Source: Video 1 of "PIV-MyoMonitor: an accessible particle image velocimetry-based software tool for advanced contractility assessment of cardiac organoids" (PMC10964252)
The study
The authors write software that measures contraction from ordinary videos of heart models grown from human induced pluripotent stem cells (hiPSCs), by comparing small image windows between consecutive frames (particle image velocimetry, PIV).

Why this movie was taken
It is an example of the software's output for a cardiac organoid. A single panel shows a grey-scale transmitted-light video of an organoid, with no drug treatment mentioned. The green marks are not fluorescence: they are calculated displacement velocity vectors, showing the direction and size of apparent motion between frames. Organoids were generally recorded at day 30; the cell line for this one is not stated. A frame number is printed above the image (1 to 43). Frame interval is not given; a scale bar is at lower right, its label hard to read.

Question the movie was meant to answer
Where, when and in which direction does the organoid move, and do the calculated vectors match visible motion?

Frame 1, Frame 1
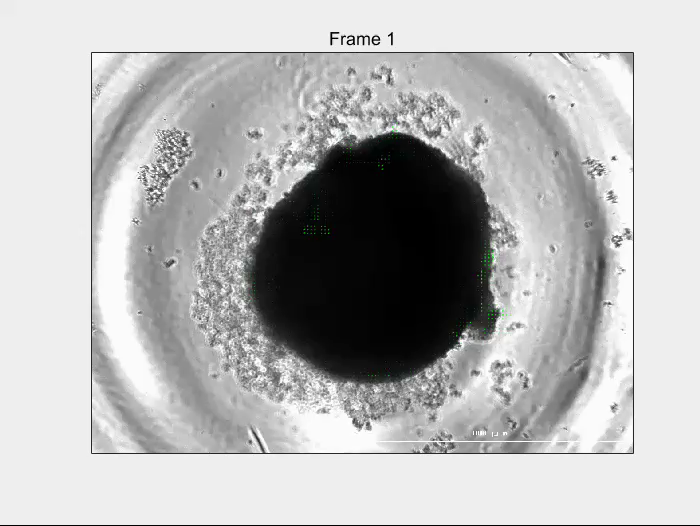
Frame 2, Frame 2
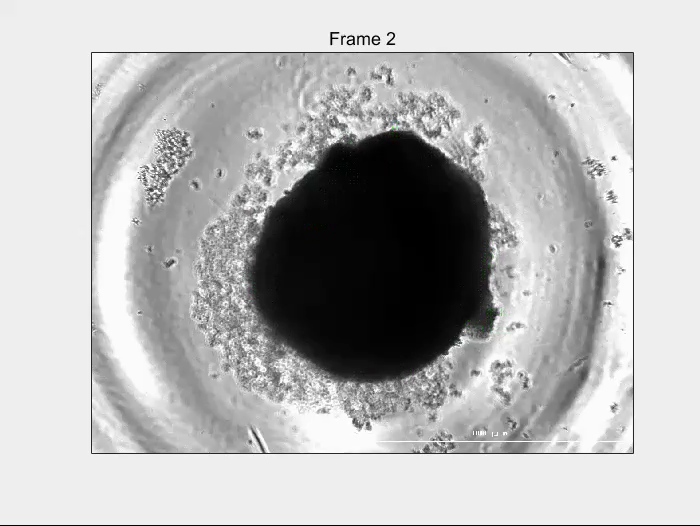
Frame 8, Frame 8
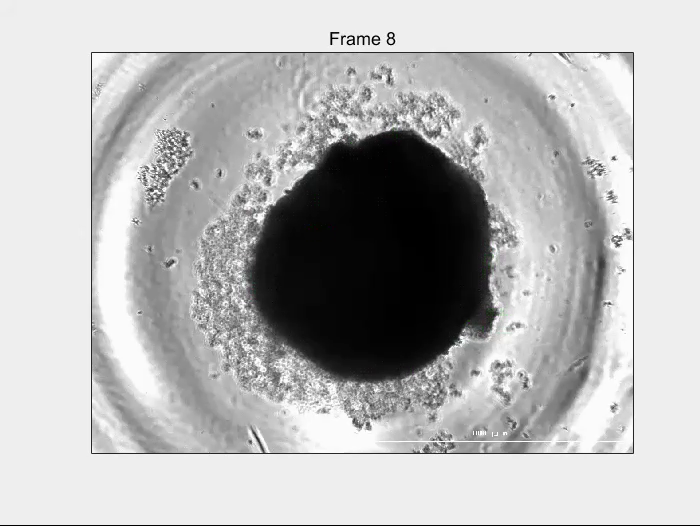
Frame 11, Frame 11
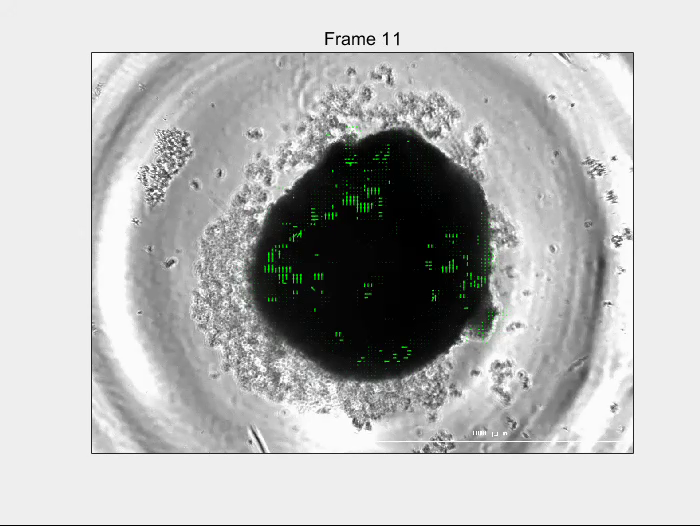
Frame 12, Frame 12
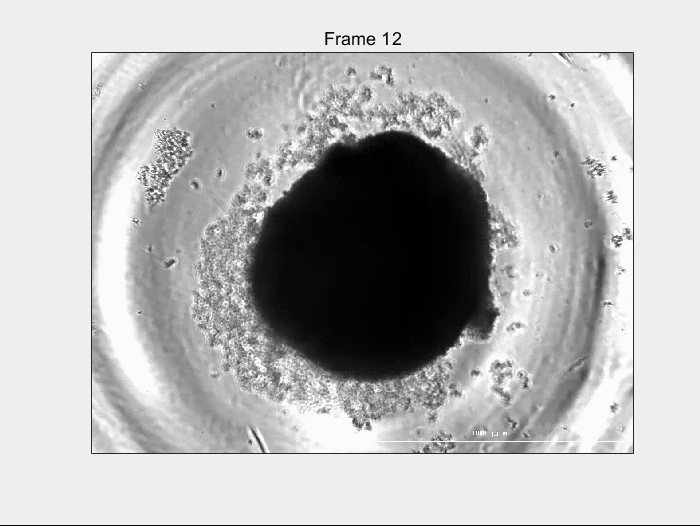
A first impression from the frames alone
Nearly all real shape changes fall on alternate frames, so the movie may show each camera image twice. Seen, from the step-by-step notes: clear shape changes arrive at frames 2, 10, 12, 14, 22, 24 and 26, all even, then at 34, 35 and 37. Shapes match or hold at 10-11, 12-13, 22-23, 24-25, 32-33 and 35-36. Most rim vectors also appear on the frame before each change and vanish on the next. This is what doubled images with one missing duplicate near frame 34 would give. Inference: counted in unique images, contraction (10, 22, 34), recoil (1, 12, 24, 35) and settling (2, 14, 26, 37) would each recur every six images. The apparent mixture of 11- and 12-frame intervals would then be a conversion effect, and the 'held' peak and 'held' overshoot would carry no physiological meaning. Very small changes at 15, 21 and 38 do not fit exact doubling and would have to be codec refinement.

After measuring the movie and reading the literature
Some pauses may be repeated camera images
In this beating heart-organoid movie several neighbouring frames show the same outline, so some apparent pauses are probably repeated pictures, but not every frame is doubled and a real brief hold cannot be ruled out.

A beating organoid should squeeze, recoil and settle smoothly. Here it moves in jerks: step, stop, step. The first reader proposed that every camera image appears twice, with one duplicate missing near frame 34.

Exact doubling is wrong. Of 16 transitions it predicts to be still before frame 34, 12 are still and 4 are not, and most still ones are simply rest. Motion on neighbouring transitions breaks the pattern at 13/14, 20/21, 33/34 and 36/37.

The stops themselves are seen. In Video 3, the same recording without overlay, the rim steps 1.26 then 0.00 px (frames 1-3), 3.09, 0.00, 1.14, 0.00 px (23-27) and 1.70, 1.56, 0.00, 0.81 px (33-37). The authors' own velocity, calculated before final encoding, is zero at six transitions with motion on both sides (2, 10, 12, 24, 26, 35). The final file's compression alone cannot explain that.

What causes them is untested: no raw file or time stamps. I used direction as a substitute. A repeated image in a smooth movement should be followed by more motion the same way; a real hold at a turning point by reversal. In this recording the result does not favour repeats: 3 of 5 stops precede a reversal, 1 clearly continues, 1 is neutral. The test is weak here because so few images span each movement. Also, an overshoot hold occurs in 3 of 3 beats, as real physiology could give. On the other side, the contraction turn in beat 3 has no hold at all.

In Video 15, a different organoid, 12 of 12 stops are followed by motion in the same direction, which fits repeated images well, although an earlier shuffle test there was not significant (p=0.21). In Videos 5/7 only 2 of 8 stops continue the same way. So repeats are well supported in one independent recording of two, and probable (about 0.65) in this one. A real hold is the main rival (about 0.25).

A side result: at transition 22 the rim is nearly still (0.29 px) and outside velocity is 0.000, yet core velocity is high (12.9) and Fig. 1C plots a plateau. An encoder refresh falls at frame 23. Core peaks at 11, 22 and 33 share this timing, but beats come at nearly the same spacing, so only transition 22 is clear.

The paper plots these stops and spikes (Figs 1, 5), admits dark-core noise and tests fewer frames (Fig. 4), not repeated ones. MUSCLEMOTION and MYOCYTER already warn about frame rate or compression.

Verdict: most likely a recording artefact, partly as described. Held states and one-frame interval differences should not be read as physiology without the raw file.

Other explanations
1. Real hold at contraction peak and overshoot, about 0.25 in this recording. For: 3 of 5 moving-flanked stops fall at reversals; overshoot hold in 3 of 3 beats; Videos 5/7 stops are mostly at reversals (cosine negative or zero in 6 of 8). Against: steps of 0.00 px beside steps of 1-3 px; the stop at transition 2 continues in the same direction (0.42); beat 3 reverses with no hold.
2. Strict doubling with one lost duplicate, about 0.03. For: transitions 1-13 alternate. Against: 4 of 16 predicted still transitions move before frame 34, and later breaks at 33/34 and 36/37.
3. Freezing by compression, about 0.07. In the final file alone: against, authors' PIV is also zero. In the input file: not excluded, and would look the same as repeats.
4. Editing: no evidence.

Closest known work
Nearest opened: PMC5805275, MUSCLEMOTION (passages by keyword): advises >70 frames/s and uncompressed video because compression loses pixel information. Same: input video quality alters contraction measures. Differs: no repeated images in the passages returned. 
PMC6805901, MYOCYTER (passages by keyword): shows compression slightly changes measured speed and low frame rate loses contraction shape; same difference. 
PMC10964252 (source, opened): plots the stops and reports core noise, not repeats. 
PMC5789600 (opened, no match). PMC12846185, PMC13558592 (abstract openings only, not opened): detection of duplicated frames for forgery. 
What is left: only that these particular recordings appear to contain irregular repeats. Frame repetition itself is a known kind of artefact.

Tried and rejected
Rim tracking in Video 1 was contaminated by green vectors; replaced by Video 3. First heatmap sums included a non-image strip; redone. Turning-point shuffle in Video 15 not significant. Whole-movie odd/even means in Video 15 similar, 0.43 and 0.57, and lag autocorrelations 0.02-0.13: no regular doubling. Video 3 autocorrelation weak, lag 1 -0.28, lag 2 0.16. Direction test did not support repeats in the main recording or Videos 5/7. My earlier wording that refreshes fall inside three held pairs was wrong: 11-12 and 33-34 are real movements; only 22-23 is held. One last literature search was refused at the call limit.

